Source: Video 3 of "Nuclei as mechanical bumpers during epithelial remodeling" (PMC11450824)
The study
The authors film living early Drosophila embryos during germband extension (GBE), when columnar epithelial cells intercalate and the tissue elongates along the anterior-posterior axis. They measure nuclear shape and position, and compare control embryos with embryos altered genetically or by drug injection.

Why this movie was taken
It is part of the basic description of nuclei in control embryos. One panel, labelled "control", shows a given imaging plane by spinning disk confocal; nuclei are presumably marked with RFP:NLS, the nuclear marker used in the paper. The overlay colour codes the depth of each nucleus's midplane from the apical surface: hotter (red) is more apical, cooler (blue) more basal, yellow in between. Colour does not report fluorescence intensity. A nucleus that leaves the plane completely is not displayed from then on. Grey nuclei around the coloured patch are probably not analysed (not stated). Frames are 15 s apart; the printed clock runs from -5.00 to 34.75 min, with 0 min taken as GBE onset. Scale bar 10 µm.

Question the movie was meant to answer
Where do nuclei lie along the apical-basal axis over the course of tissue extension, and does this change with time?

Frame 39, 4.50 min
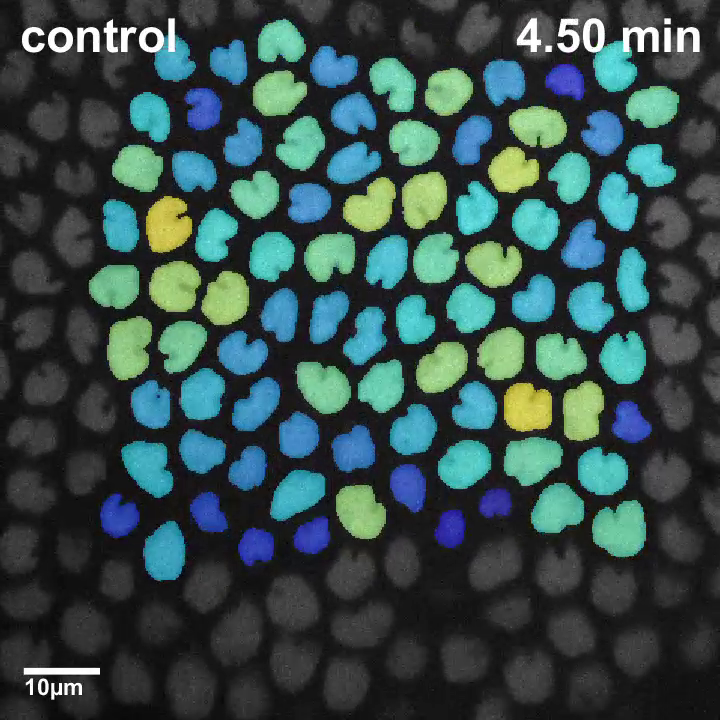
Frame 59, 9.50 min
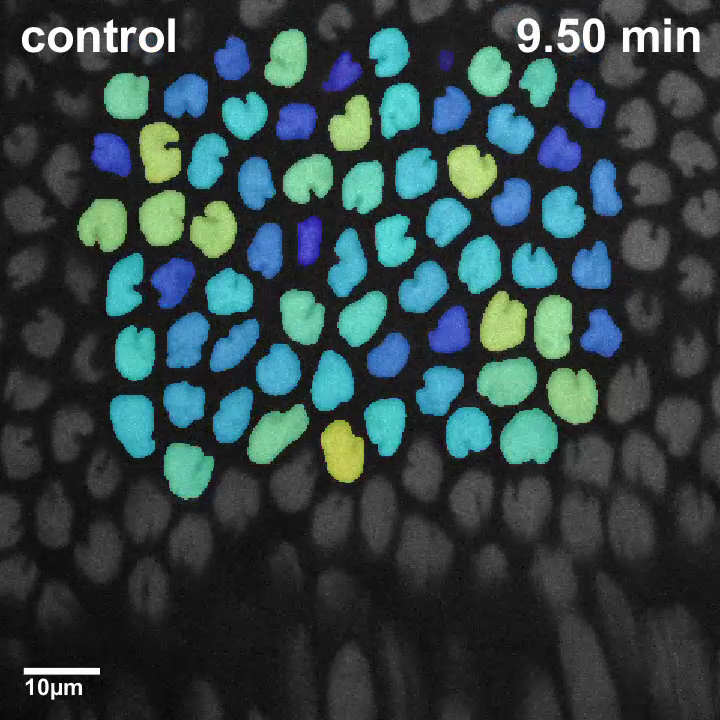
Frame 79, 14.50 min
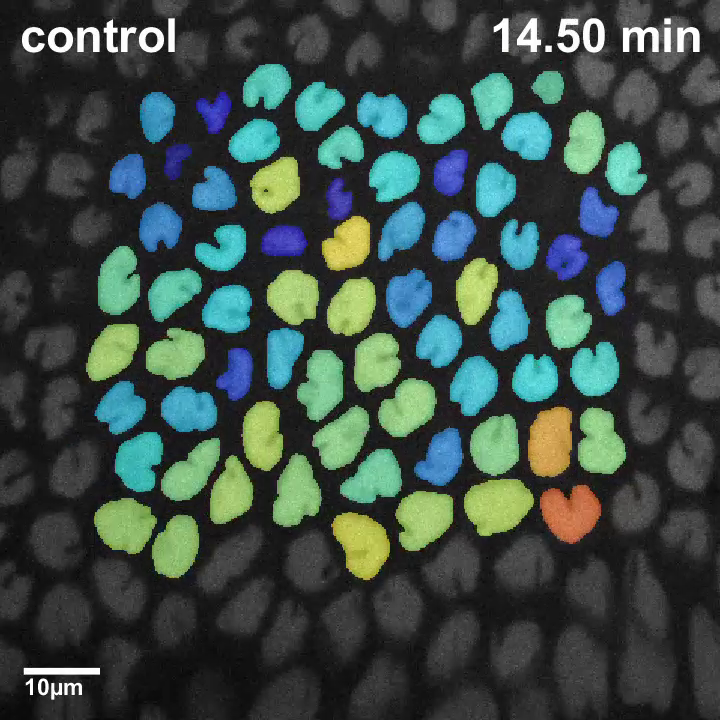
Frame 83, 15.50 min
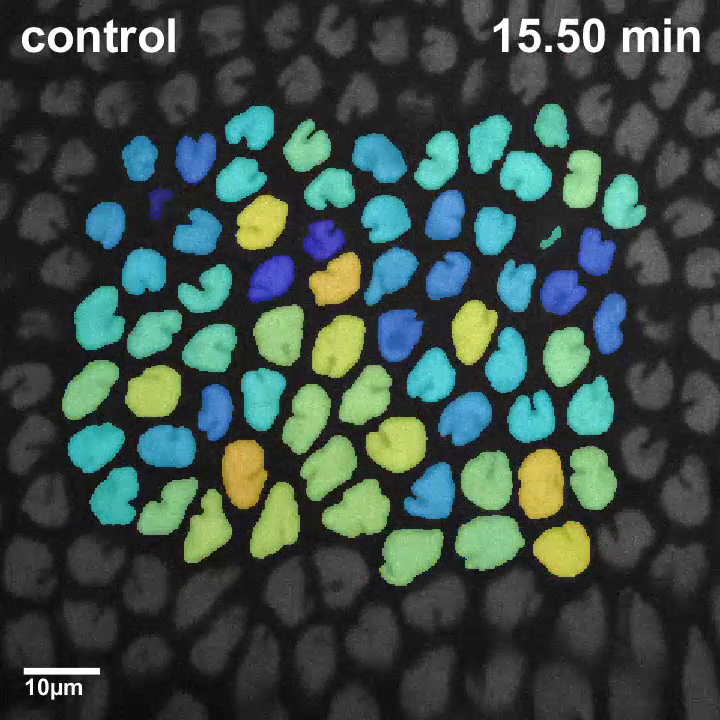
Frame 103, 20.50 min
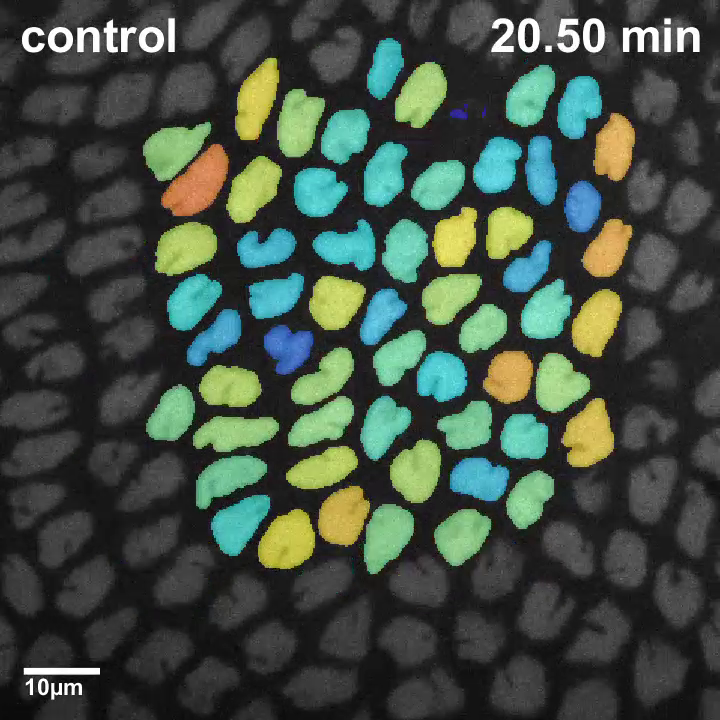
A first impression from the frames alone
Neighbouring nuclei swap depth ranks without their cells visibly changing places. Seen: in several adjacent pairs one nucleus sinks while the other rises, until their order in depth reverses. This happens before the tissue elongates and again late, while the two nuclei stay beside each other. Inference: a uniform change in cell height or a drifting surface reference shifts both nuclei the same way, so it cannot reverse them. Either wide nuclei displace one another in depth, or motors in each cell act independently. If paired opposite movement exceeds chance, nuclear position would be a mechanically coupled, tissue-level property. Other work reports that dispersal needs microtubules [PMC12697561], but this movie does not separate motor force from contact force.

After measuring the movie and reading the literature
Neighbouring nuclei swap depth no more than chance
In one filmed fly embryo some neighbouring nuclei really do reverse which one lies deeper, but about as often as nuclei far apart and without detectably opposed movement, so the film gives no evidence that they push one another aside.

In the early fly embryo, nuclei nearly fill their columnar cells, begin at a common depth and then disperse. The first reader saw adjacent nuclei reverse depth order and suggested that wide nuclei may displace one another.

What could not be tested comes first. Only one embryo carries depth, read from colours clipped at both ends; there are no raw volumes, membranes or forces here. Cause is therefore open.

The reversals are real. Depth can be recovered with little noise and nuclei tracked reliably. Between frames 39 and 59, 15 of 103 adjacent pairs reversed order, 7 of them by a wide margin, and in 4 of those 7 one nucleus sank while the other rose. These pairs share nuclei. Between frames 138 and 144, 1 of 28 did so by a wide margin.

They do not show coupling. Distant pairs matched for starting depth difference predict 17.7 and 8.9 early reversals, against 15 and 7. Neighbours' depth velocities are no more opposed than in shuffled tissue in any of 12 window-and-detrending combinations, nor for nuclei whose outlines nearly touch, and nuclei show no significant repulsion from their neighbours' depth. The test detects a synthetic exchange among a fifth of nuclei, but is weak at a tenth. So a general rule of displacement is unlikely; rare exchange is not excluded.

Some measurements lean the other way. Opposite swaps in 2-min windows number 27 against 19.2, though 12 against 16.6 at 5 min; late swaps are 2 against 0.87. In kuk embryos, an uncalibrated fluorescence proxy suggests opposed motion (z down to -3.7), but it is weaker by rank and absent when the film is cut in thirds. The control panel of the same movie shows none.

Neighbours even co-move slightly. This argues against strict independence and may be local drift or the buckling surface that Methods warn of; it could mask weak opposition.

The paper plots relative depth and pair-distance MSD; in what I read there is no rank count or velocity correlation, and Fig. 1 was read only by caption. It describes a tug-of-war only after double disruption. In zebrafish retina, neighbouring nuclear speeds were also uncorrelated, so this is a new case of a known negative.

A caution: Videos 2 and 3 are the same recording, but their clocks differ by 10 min.

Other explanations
1. Contact exchange as a general rule: predicts excess opposition, swaps and repulsion. Not found in any velocity test, with power for 20% of nuclei. About 7%. A rare or late version (<10% of nuclei) is not excluded, about 13%; support: 27 vs 19.2 opposite swaps at 2 min and 1 clear late pair of 28. These two are the part of the first reader's idea that survives or could survive.

2. Weak shared local motion, from tissue flow, cell-height change or the buckling apical surface that Methods warn of: fits the sign (z mostly +2 to +5) and its shrinkage with stronger detrending (cubic: +2.5 at 1 min, +0.4 at 4 min). It may coexist with the best reading, and may be biological or a reference error; this movie cannot separate them.

3. Colour, tracking or splice artefact: about 3%.

4. Regional rise of ventral-margin nuclei as the mesoderm invaginates: visible in a check and plausibly responsible for several early reversals (inference, not separately counted); not pairwise coupling.

5. Independent motors: compatible, not tested here. Microtubule dependence is shown by the authors, but lack of opposed motion does not itself identify motors.

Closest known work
Nearest: PMC7538155 (Azizi 2020, zebrafish retina; opened by passages). Each nucleus's speed was compared with its nearest neighbours' by position, direction and one-step delay; no correlation was found, and they infer little direct transfer between nuclei although steric crowding shapes their diffusion. Same kind of question and a like negative. Left as new here: a depth-rank count and a signed velocity test in Drosophila germband, one embryo.

PMC11450824 (source, opened): dispersal and pair-distance statistics; tug-of-war only in kuk MT-.

PMC12697561 (Budhathoki 2025, opened by passages): same lab and tissue; dispersal needs non-centrosomal microtubules (CLASP, Patronin, EB1); no neighbour-coupling test in the passages read.

Abstract only, not opened: PMC2791877 (stochastic nuclear migration in retina); PMC8356022 (photoreceptor nuclei move basally, likely by passive displacement by neighbours, the opposite view); PMC4309187 (review of community-level mechanics).

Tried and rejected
Rejected as causes of the reversals: identity swaps, duplicate frames, colour noise. No support found: velocity opposition, outline-gap contact, similar-depth pairs and repulsion, a high-low checkerboard of depths (eight of eight frames within about 1.6 SD of shuffle).

Other movies, by fluorescence change. V4 control: z +2.8 to +5.2 over the film, thirds +2.9, +1.1, +1.7; next ring +0.5; optical bleed could contribute. V4 kuk: opposed lean, z -3.7 and -2.2 (log), -3.3 and -2.7 (difference), -1.8 and -1.8 (rank), -1.8 (bright only); thirds +0.3, +0.3, -1.0, with jumps at frames 70 and 76. This is the result most favourable to contact exchange; it may be real in stiff nuclei, but it fails in the thirds, so I do not claim it. V6 colchicine: z +0.4 to +1.0 overall, thirds -0.5, +0.8, +3.4, so the control's co-movement is not clearly reproduced there.

The proxy was not calibrated. In-plane area follows depth in the main movie only moderately (r of changes 0.44 and 0.68). V10 was viewed, not measured. Whether V4's control is a different embryo from Video 3 was not tested.

